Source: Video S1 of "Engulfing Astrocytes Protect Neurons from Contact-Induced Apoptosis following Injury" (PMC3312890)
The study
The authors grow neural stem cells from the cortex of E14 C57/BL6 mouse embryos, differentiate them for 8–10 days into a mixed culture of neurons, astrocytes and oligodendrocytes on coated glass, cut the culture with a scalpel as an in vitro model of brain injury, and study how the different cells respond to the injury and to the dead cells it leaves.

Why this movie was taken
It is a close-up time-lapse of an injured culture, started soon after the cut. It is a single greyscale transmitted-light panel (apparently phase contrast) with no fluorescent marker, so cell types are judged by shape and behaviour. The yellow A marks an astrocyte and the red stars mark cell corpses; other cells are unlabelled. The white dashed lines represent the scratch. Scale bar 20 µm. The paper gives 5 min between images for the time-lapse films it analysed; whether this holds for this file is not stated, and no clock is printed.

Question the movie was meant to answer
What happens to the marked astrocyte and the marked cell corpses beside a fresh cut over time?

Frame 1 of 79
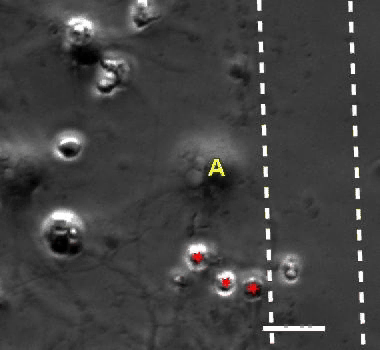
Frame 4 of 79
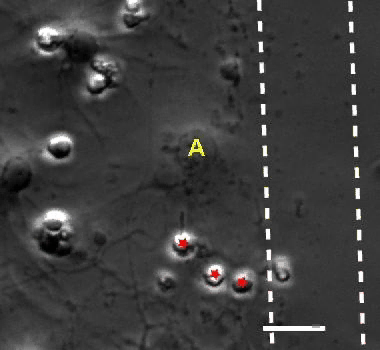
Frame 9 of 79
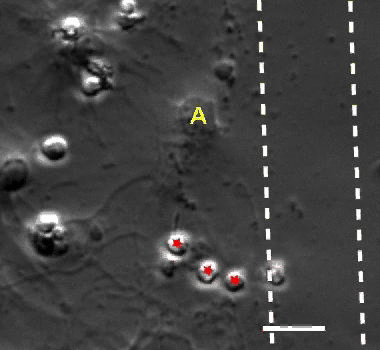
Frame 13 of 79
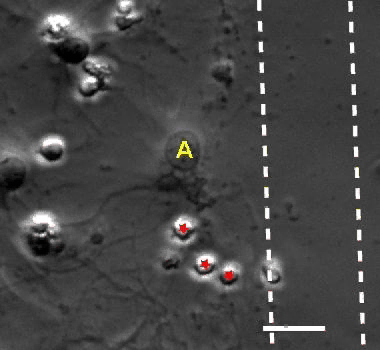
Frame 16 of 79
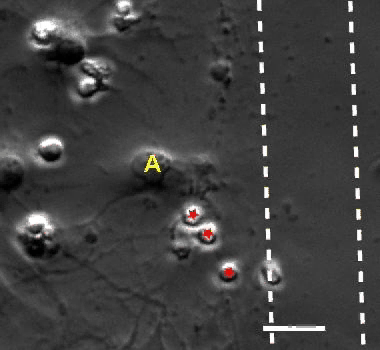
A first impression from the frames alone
The fibre that first seemed to pull the nearest corpse may be the same fixed process that stays anchored to the end. Seen: a short straight process meets the first corpse in frames 1-9, and a short process stands at nearly the same place in frames 16-79. If the culture's drift is judged from the stationary round body far from the cut, the two coincide by eye in frames 1, 3, 5, 9, 16, 18, 36 and 79. The corpse hides the site around frames 12-14. Inference: the process was not a rope reeling the corpse in. The corpse travelled along or over a fixed stub, and the small unmarked body later came to rest at its tip (frame 43). Early notes treated it as a tensed fibre that shortened, so this would change how the first pull is explained. It could be an adhesive track, a cut neurite or an astrocyte retraction fibre.

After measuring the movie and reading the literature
A corpse moves past a fibre that stays
In one film, a thin fibre that seems to reel a dead cell toward an astrocyte is still in the same place after the dead cell has passed, so its shortening probably did not pull the dead cell in; what did is unknown.

In this film an astrocyte beside a cut gathers dead cells. A thin straight process joins the nearest corpse to the astrocyte and seems to shorten as the corpse approaches. The source paper describes corpses being adhered to and dragged by processes.

What cannot be tested here comes first. Nothing is labelled, so who owns the process, whether the corpse was attached and what supplied the force are unknown. Everything below rests on one process in one movie, and on authors' star marks for the corpses.

The culture drifts by 27-30 px. After registration on a round body, independent patches agree within 1 px in frames 1-19. The process then lies on one line at x = 163-166 px early and late, interrupted while the corpse hides it. From about frame 21 its outer end stays near y = 243 whenever it is uncovered. Early, the outer end is poorly measured: the match is weak in frames 1-2 and fails in 3-4, and the upper part prefers a 3-6 px shift along the axis in some early frames. So it is sideways fixed, but a small early shift along its length remains possible. After the corpse has passed, the line is still there. Shortening of this fibre therefore probably did not pull the corpse in (0.8); the corpse covering it explains the apparent shortening.

The upper end leans by 5-7 px in frames 10-11 and 24-26, so it is not a mark on the glass. An anchored process or retraction fibre of the astrocyte fits best, but a stuck neurite fragment is a serious rival (0.3).

The idea that corpses use it as a track is weaker. Corpse 1 advances 4.5 µm near the axis in frames 1-4, stalls in frames 4-10, then makes most of its journey, 21 µm, mainly 10-20 px to one side. A small body later moves into the cell 5-9 px beside the process; it was passing, not resting, at frame 43. The other two marked corpses stay off to the side, so 2 of 4 bodies came close.

In Video S2 one corpse moves about 22 µm while a line is visible behind it from about frame 120; but an earlier line faded as another body came in, as a rope would. Videos S3-S5 were only sampled.

Figure 3A shows the process, unlabelled, in all four panels. Transport along standing protrusions is known for viruses. What is new is small: this fibre outlasts the corpse's passage. Labelled astrocyte membrane and neuronal tubulin, imaged in registered films of several cells, would decide the rest.

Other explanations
1. Fibre shortens as a rope: predicts that the outer end comes in with the corpse or that the fibre is gone afterwards; it is still there. About 0.1, since early outer-end matches are weak. A second short line beside it in frames 1-3 and 7 could still have pulled.
2. Cut neurite or debris stuck to the dish, with corpse and cell edge passing over it: fits the fixed end and a tugged upper end. About 0.3. Video S2 has an isolated dash that swings in 96-113 and is still from about 115.
3. Mark on the glass: contradicted by the leaning upper end. About 0.05.
4. Two different processes, one lost while hidden: needs the same sideways place within 1-2 px. About 0.08; not excluded because the early outer end is weakly measured.
5. Registration artefact: patches agree within 1 px in frames 1-19. About 0.02.
6. Corpse moved by the astrocyte body or by flow, process incidental: not excluded and favoured by the off-axis travel; about 0.4, overlapping with 2 and the best explanation.

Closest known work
PMC2518865 (opened, passages) is nearest in mechanism: virus particles move inward on the outside of standing filopodia and retraction fibres by actin retrograde flow at 2.2 µm/min. Differs: 55 nm cargo, HeLa and HaCaT cells, labelled. Corpse 1 here averages about 0.3 µm/min (frames 1-4), about 0 (4-10) and about 0.5 (10-19) at 5 min per frame, below that rate and uneven.
PMC3312890 (source, opened, passages): same event described as adhesion and dragging.
Left as new: only that this one fibre outlasts the corpse's passage.
PMC10276914 (opened, passages): astrocytes engulf corpses; nothing on a fixed process. PMC7667883 (opened, passages): astrocytes engulf microglial debris, fixed tissue.
Abstract only: PMC5299216 (bead carried on lamellipodial surface); PMC3791455 (macrophage filopodium holds bacteria while a lamellipodium advances beneath).

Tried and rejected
Frame-to-frame tracking of cut dots and dark bodies as drift references: confounded by the dashed overlay or by real movement; replaced by fixed patches. Upper-part template on frames 4-9: uninformative, and along-axis position in 1-3 and 7 disagrees by 3-6 px. Automatic outer-end detector in frames 1-36: often locks onto corpses, not used. Isolated dash in Video S2 as a repeat: rejected, no corpse rides it. The track reading, as a firm claim: rejected because most of corpse 1's travel is off axis.

